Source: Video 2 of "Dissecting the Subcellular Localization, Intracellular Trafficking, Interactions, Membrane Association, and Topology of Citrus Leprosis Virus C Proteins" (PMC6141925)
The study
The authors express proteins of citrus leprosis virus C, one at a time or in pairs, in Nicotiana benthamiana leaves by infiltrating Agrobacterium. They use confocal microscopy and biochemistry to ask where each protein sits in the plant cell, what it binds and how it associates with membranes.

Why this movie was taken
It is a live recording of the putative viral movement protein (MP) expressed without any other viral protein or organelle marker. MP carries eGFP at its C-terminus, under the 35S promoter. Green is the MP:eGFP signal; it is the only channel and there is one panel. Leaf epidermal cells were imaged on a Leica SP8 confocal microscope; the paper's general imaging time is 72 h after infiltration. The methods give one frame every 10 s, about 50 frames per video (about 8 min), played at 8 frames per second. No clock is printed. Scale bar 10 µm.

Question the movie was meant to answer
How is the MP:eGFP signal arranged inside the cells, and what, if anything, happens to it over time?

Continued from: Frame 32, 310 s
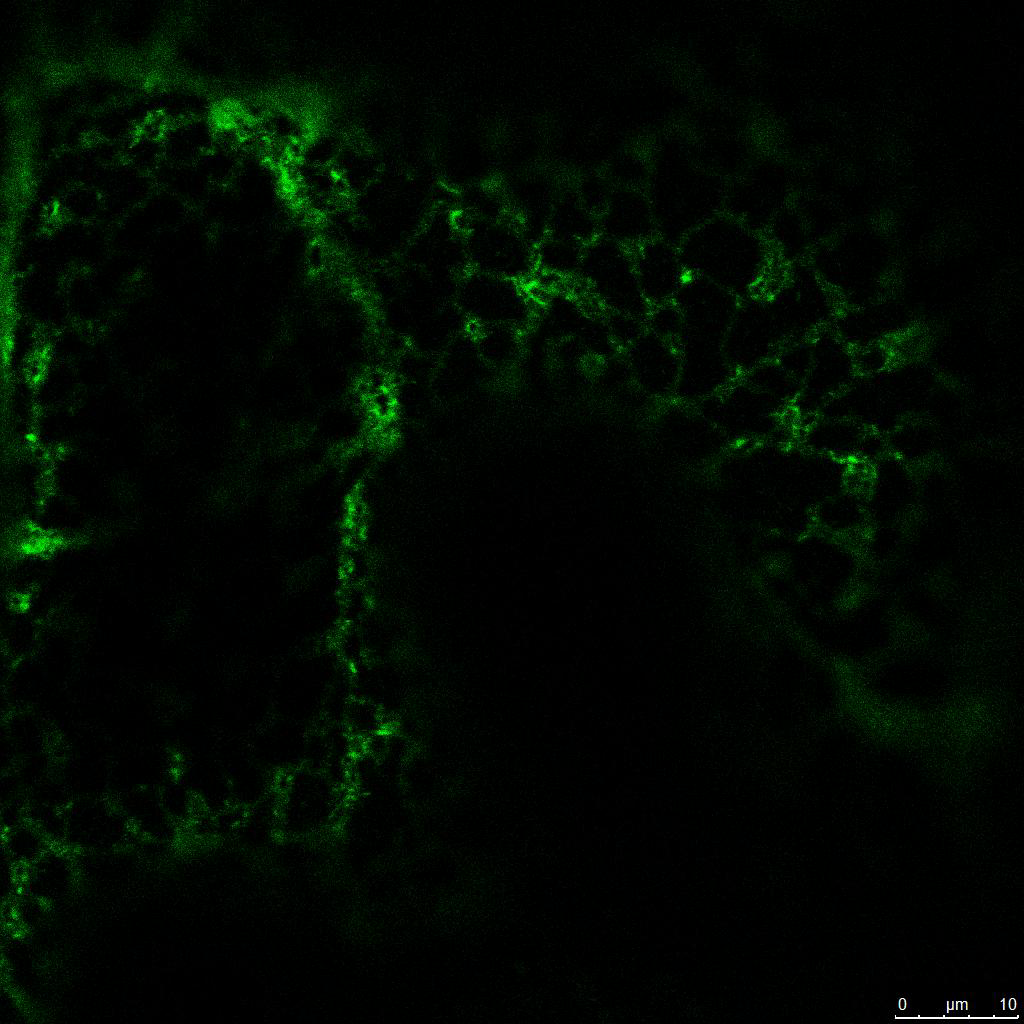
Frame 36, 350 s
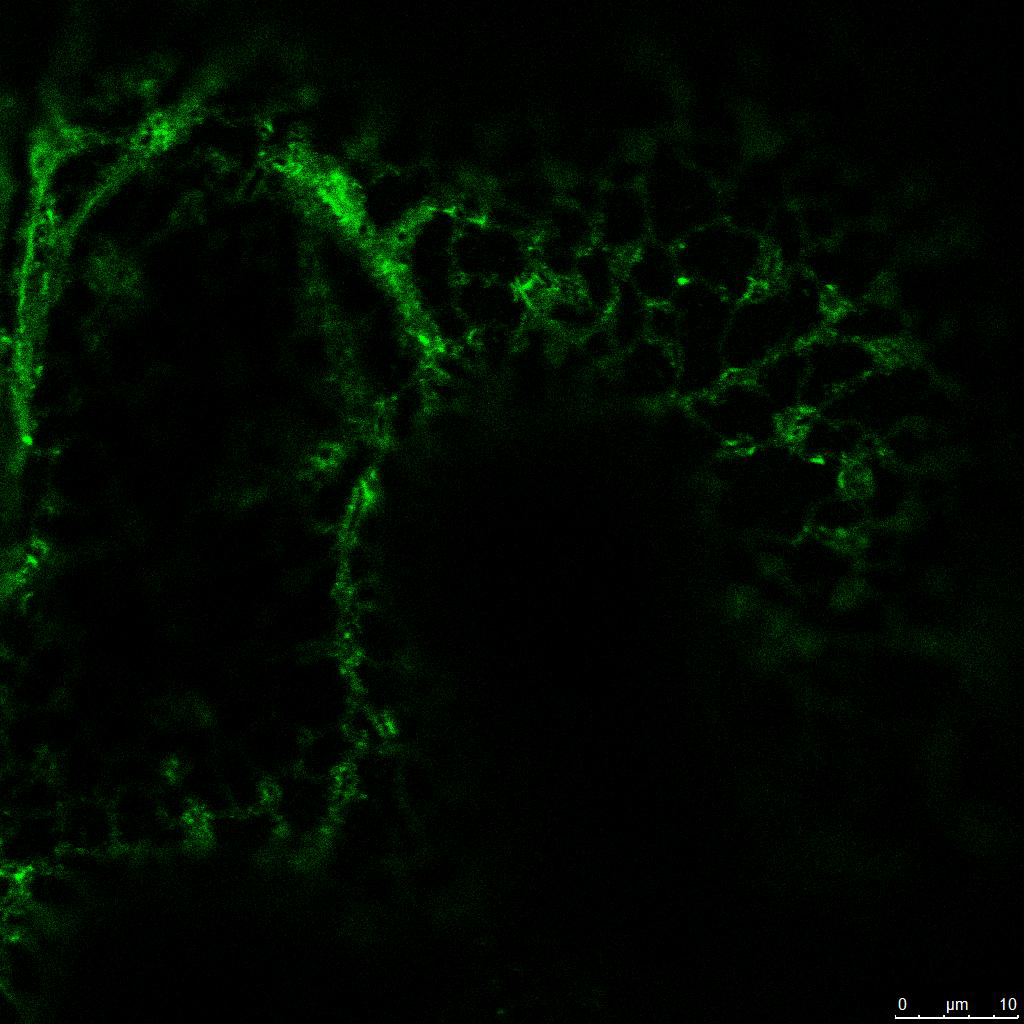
The cells are unpacking gathered MP-bearing membrane into streams along their edges, probably ER drawn along actin. The upper mass compacts around small holes at 320 s and a second clump appears beside it. By 330 s the first sends a broad arm leftward, and by 350 s strands converge along the left margin. The second clump lengthens from 340 s into a forked strand about 20 µm long by 350 s. A gap separates this strand from the left cell's fainter rim, and its branch meets the mesh next door, so it may belong to the neighbouring cell; the two streams need not share a source.

A strand across the vacuole reappears at 320–330 s, forks by 340 s and largely fades by 350 s. My earlier choice between a lost track and lost focus therefore remains open, since it may have drifted out of focus or re-formed.

The left-margin spot stays put as strands assemble around it, and the mesh next door keeps its bright knot and many openings. This again supports local streaming past tethered sites, without overall MP loss.

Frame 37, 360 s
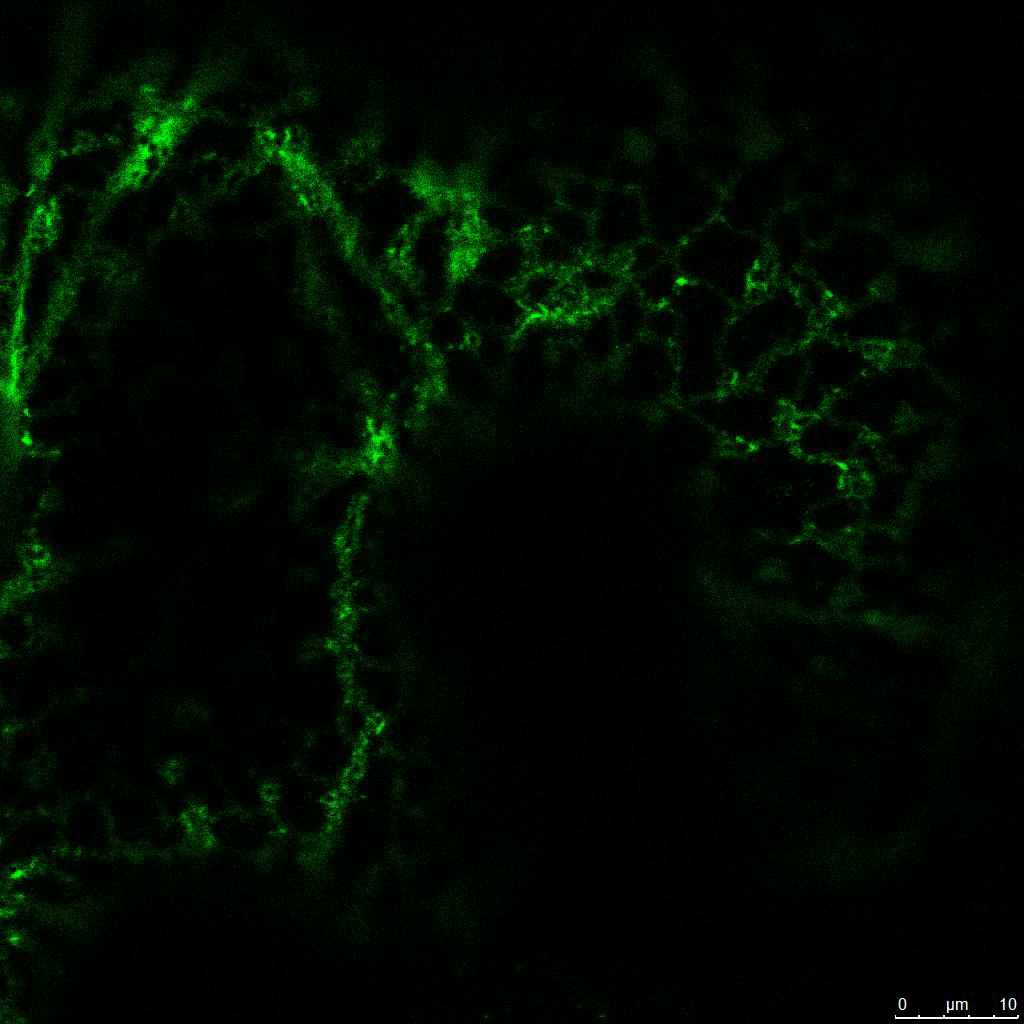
Both regions break their streams into packets within 10 s, probably as cytoplasmic streaming bunches ER at some points and draws it away from others. The forked strand loses its dense middle and thins, while a perforated mass about 9 µm tall appears where its side branch had met the neighbouring mesh. If the dense segment fed that mass, it moved about 1 µm/s, plausible for actomyosin transport. That would strengthen the case that the strand belongs to the neighbouring cell, although a rise in focus could also reveal new membrane.

Along the left cell's upper edge, the arm's small clump grows into a packet of similar length, pierced by holes as fenestrated ER would be. A knot about 4 µm across brightens on its right margin. Next door, a loose tangle tightens into a ribbon about 8 µm long. The nearby bright knot and the left-margin spot stay put, so MP is still being redistributed around fixed sites rather than collecting in them.

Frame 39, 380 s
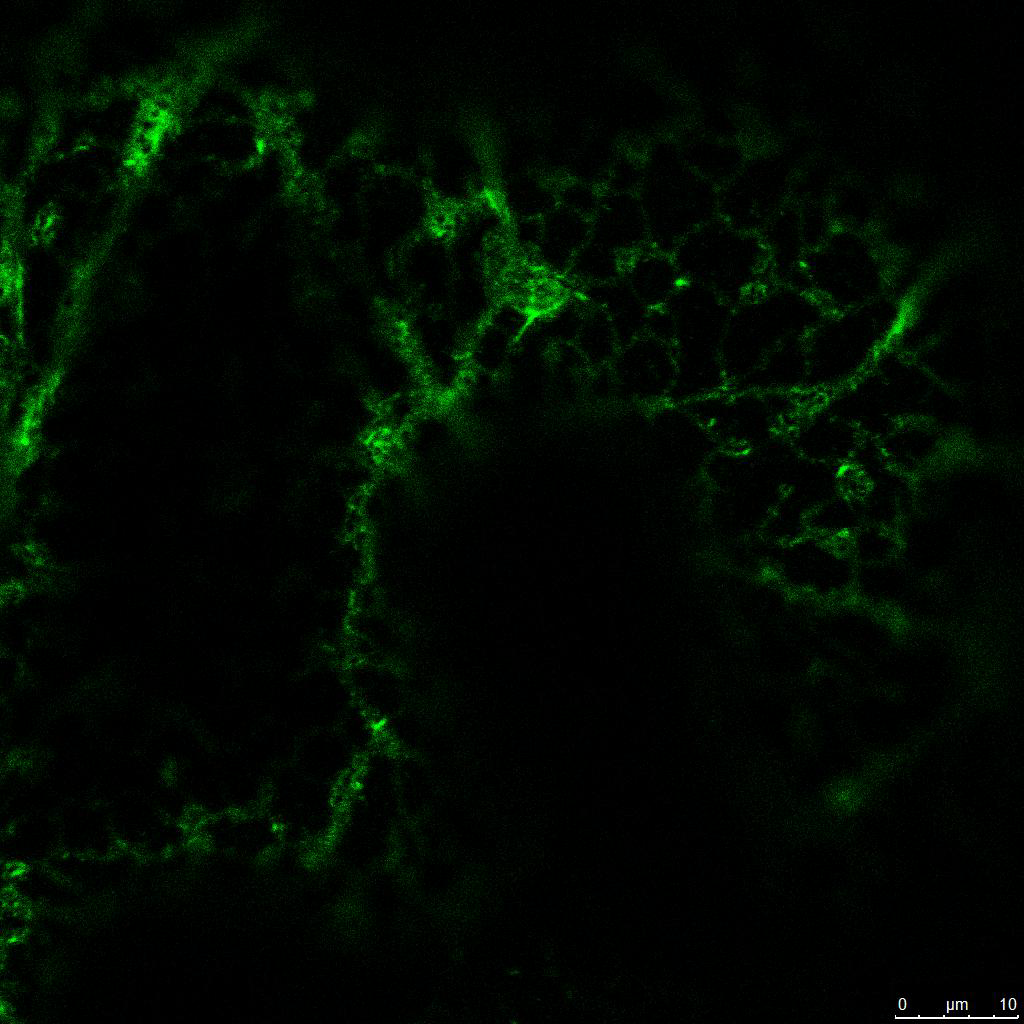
The neighbouring cell is gathering part of its MP-bearing mesh into a compact body and new strands, probably as actomyosin streaming pulls ER along shifting actin tracks. Its ribbon bunches at 370 s, and by 380 s it has become a perforated, roughly triangular mass about 7 µm across. A straight rod about 3 µm long projects from the mass, like a membrane tubule under tension or MP on a filament. The 9 µm mass beside it shrinks to a knot and may have contributed membrane.

The forked strand breaks midway at 370 s, and by 380 s its lower part is a Y with one arm reaching the new mass. This supports a neighbouring-cell origin, but its base now abuts the left cell's margin knot, so ownership remains uncertain and transfer unproven. Farther right, a curved strand over 20 µm long assembles from 370 s, while the bright knot and a small ring hold position.

The left cell's upper packet spreads at 370 s and is compact again at 380 s, so packing remains reversible.

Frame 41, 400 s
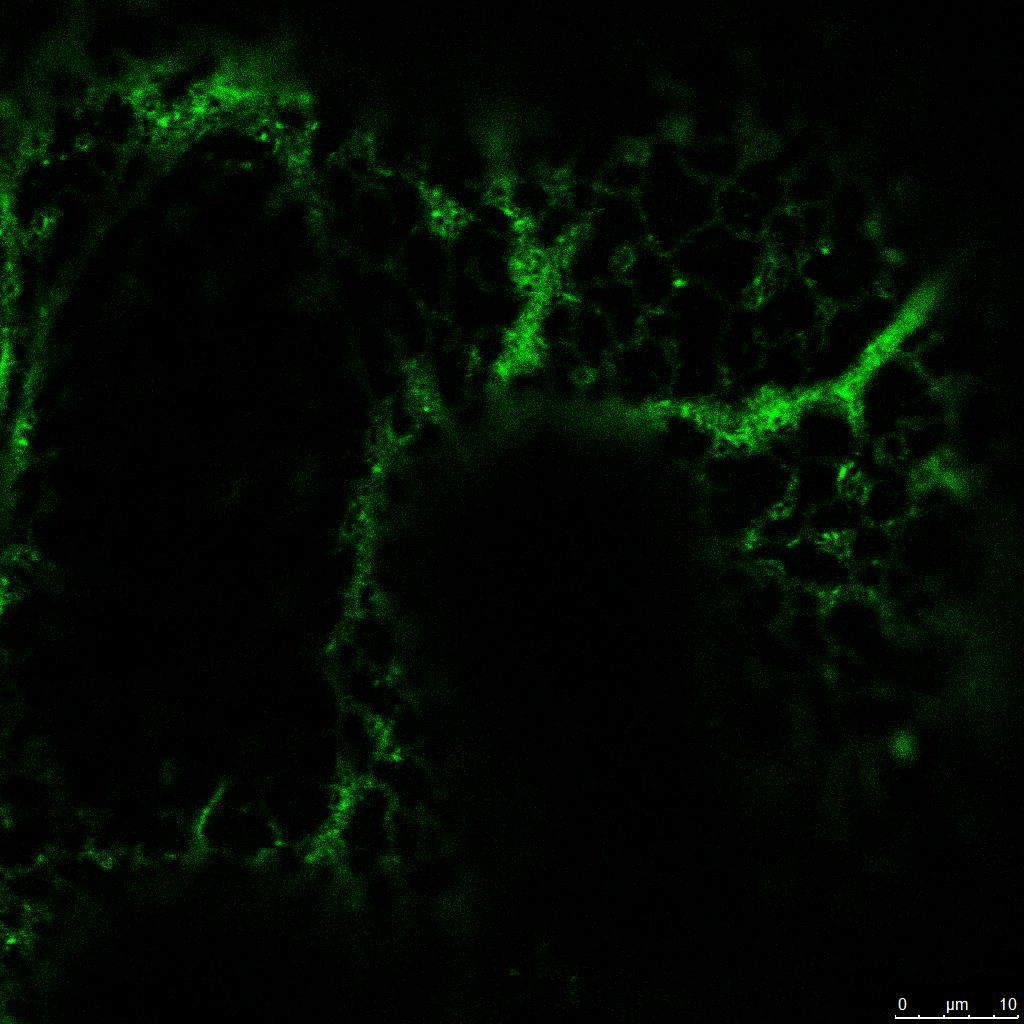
The neighbouring cell is loading MP-bearing membrane onto its curved strand, probably ER delivered by actomyosin streaming. By 390 s the thin strand has widened and gained a perforated, sheet-like mass about 9 µm long. By 400 s this mass is denser and about 13 µm long, joined to a thick, straight trunk with a new short side branch. The surrounding mesh, bright knot and small ring remain sharp and nearly fixed, so a focus shift alone is unlikely to explain this local enrichment. A blurred patch beyond the strand brightens at 390 s and dims by 400 s; it might be a passing packet, but its link to the strand is unseen.

The triangular mass loses its straight rod by 390 s and stretches into a strand about 16 µm long by 400 s, so that rod was short-lived. Its arm toward the left cell's margin also disappears, favouring a neighbouring-cell origin without proving it. Meanwhile, the left cell's upper packet spreads at 390 s into a band that becomes dense by 400 s, as its diagonal strand thins.

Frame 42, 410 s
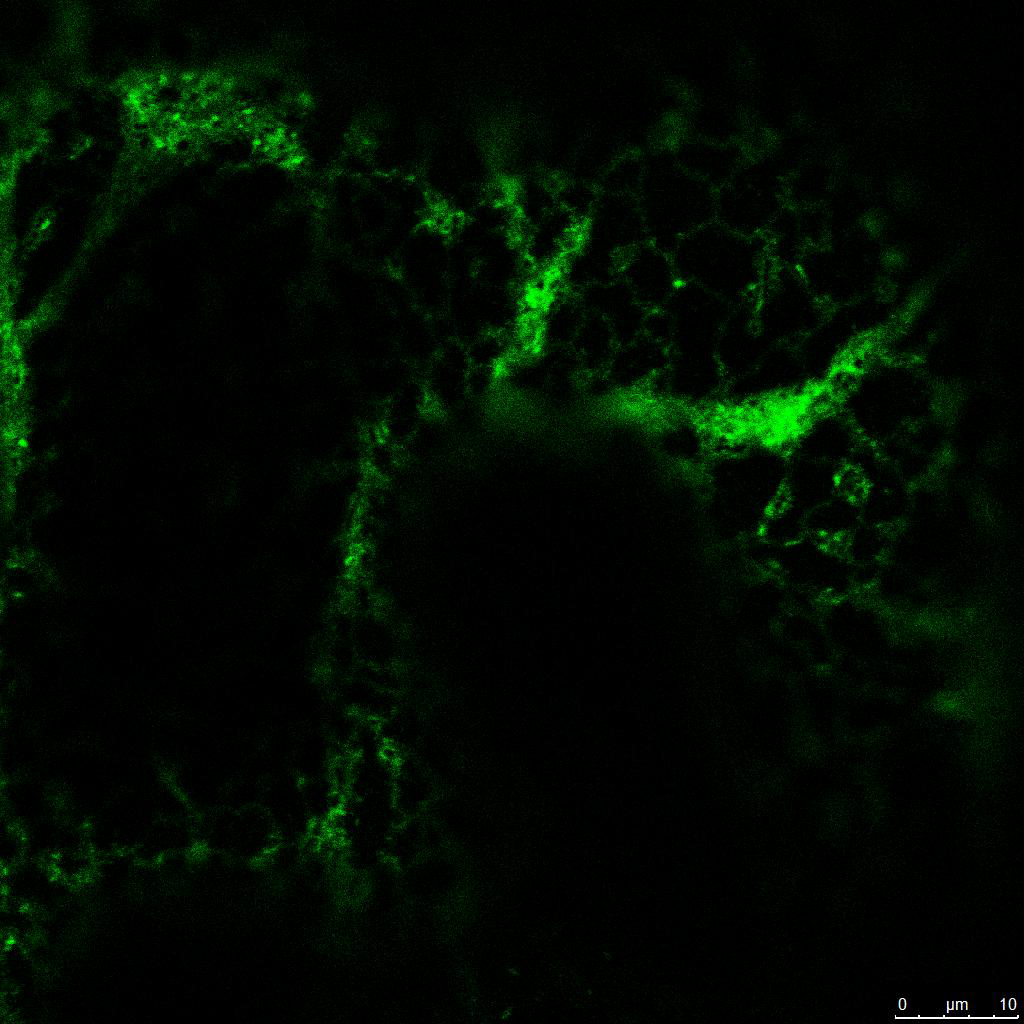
The neighbouring cell packs more MP-bearing membrane into the body on its curved strand, probably because streaming drives ER along the trunk faster than it leaves. The body becomes the brightest structure in view. The thick trunk beside it dims at its far end and opens into perforated membrane, and its side branch largely disappears. A blurred patch past the body's other end also brightens, so membrane may be travelling from trunk to body and beyond, although a tilt of the trunk out of focus could contribute to its dimming.

In the left cell, the upper band condenses into a perforated block about 15 µm long. The diagonal strand linking it to the left margin broadens again, so its earlier thinning was temporary.

The bright knot stays put while nearby mesh shifts, and a perforated ring below the curved strand also keeps its place although its neighbours change shape. Both therefore behave as tethered sites beside heavy membrane traffic.

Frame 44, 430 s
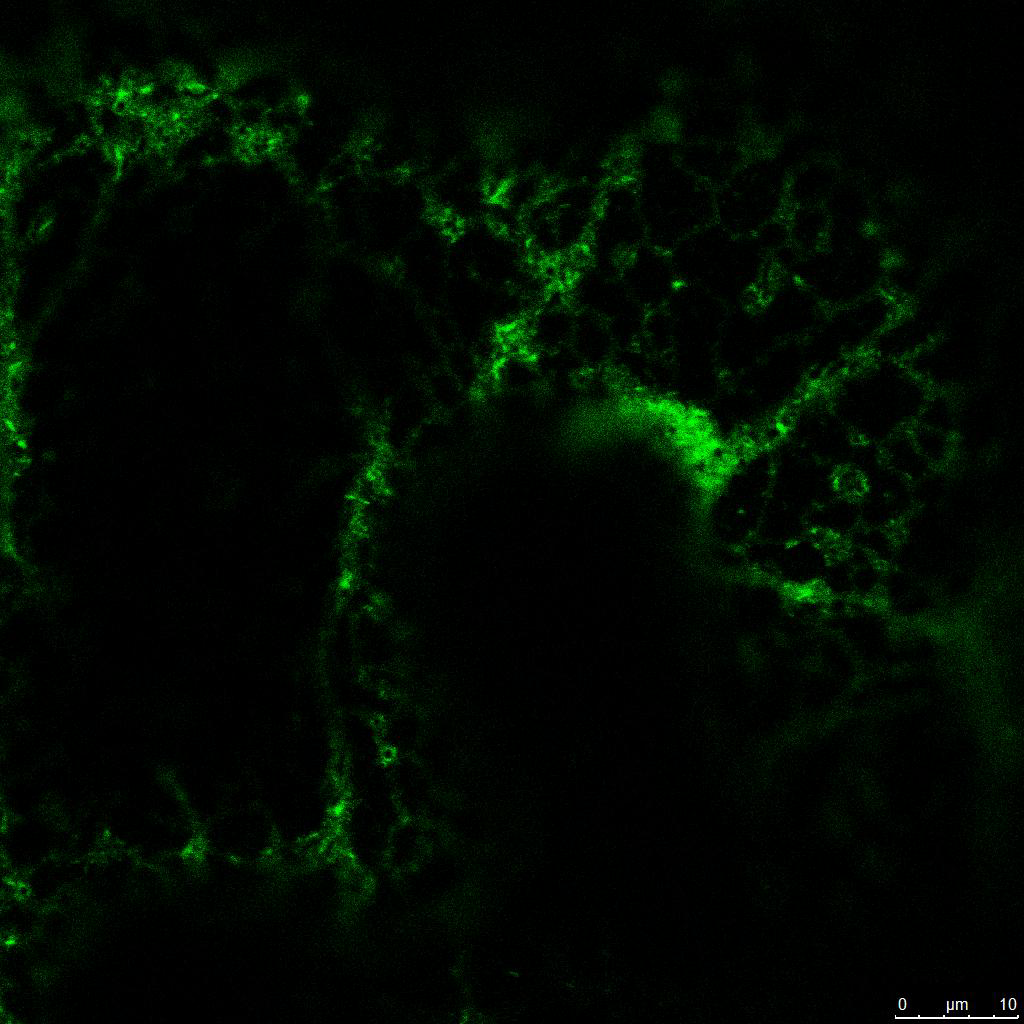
The neighbouring cell moves its packed MP-bearing body along the curved strand, probably as ER carried by actomyosin streaming. The brightest part shifts about 7 µm away from the trunk by 420 s, roughly 0.7 µm/s, as the trunk thins. Between 420 and 430 s the brightest part stays where it is, at a bend in the strand, while the body's leading side spreads further around the dark area that the network encircles. That area has shown no MP mesh at any point so far, so it may be a neighbouring cell without MP, or a surface dipping out of focus, rather than vacuole. The trunk is loose, perforated mesh again. The trunk's loss and the body's displacement together support my trunk-to-body flow better than a tilt out of focus.

The separate forked strand loses one arm by 420 s, then breaks into two perforated clumps with new branches. On a lower strand a compact clump brightens by 430 s; its source is unseen. The left cell's upper block frays at 420 s and divides into two clumps as its diagonal strand thins.

The bright knot stays put. The perforated ring below the trunk, about 3 µm across, is squeezed at 420 s and round again by 430 s in the same place, so it is one persistent structure that deforms as membrane passes. MP still shows no overall loss.

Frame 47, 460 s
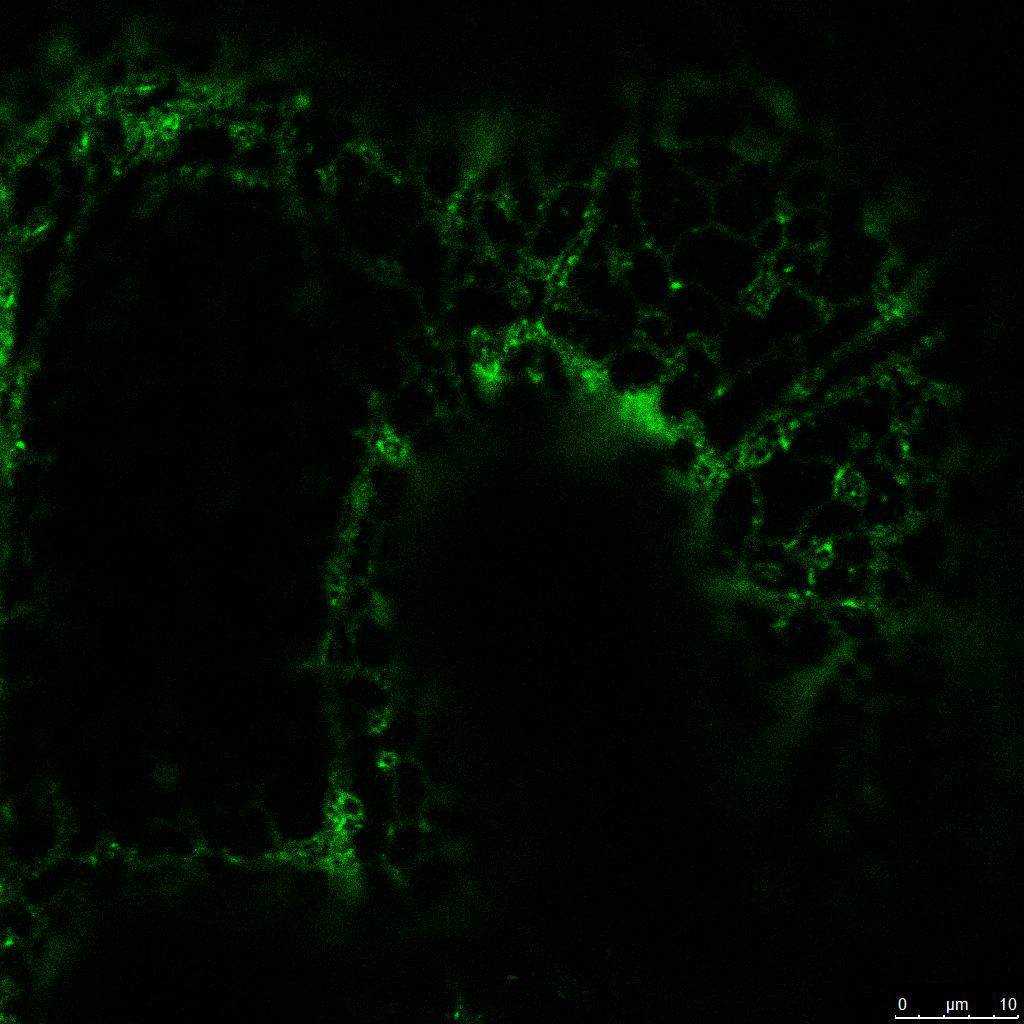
The neighbouring cell carries its MP-bearing body farther along the curved strand while unpacking membrane behind it, as expected of ER drawn by actomyosin streaming. After its pause the brightest part advances about 7 µm by 440 s, roughly 0.7 µm/s, then at 450 s it blurs over the edge of the dark area, so membrane is probably leaving the focal plane into deeper cytoplasm. The sharp clump nearer the trunk at 460 s could be a following packet or the same body partly turning back. The trunk meanwhile opens into looped, diverging strands.

The forked strand's clumps loosen from 440 s into mesh and a thinner strand. By 460 s its base appears joined to the curved strand by a perforated chain, strengthening the case for a neighbouring-cell origin, though one optical section cannot prove continuity.

The left cell's two upper clumps spread into a fibrous band, and an MP ring stands out at its lower corner. The bright knot stays put and the 3 µm ring persists, slightly deformed, so remodelling still spares local sites.

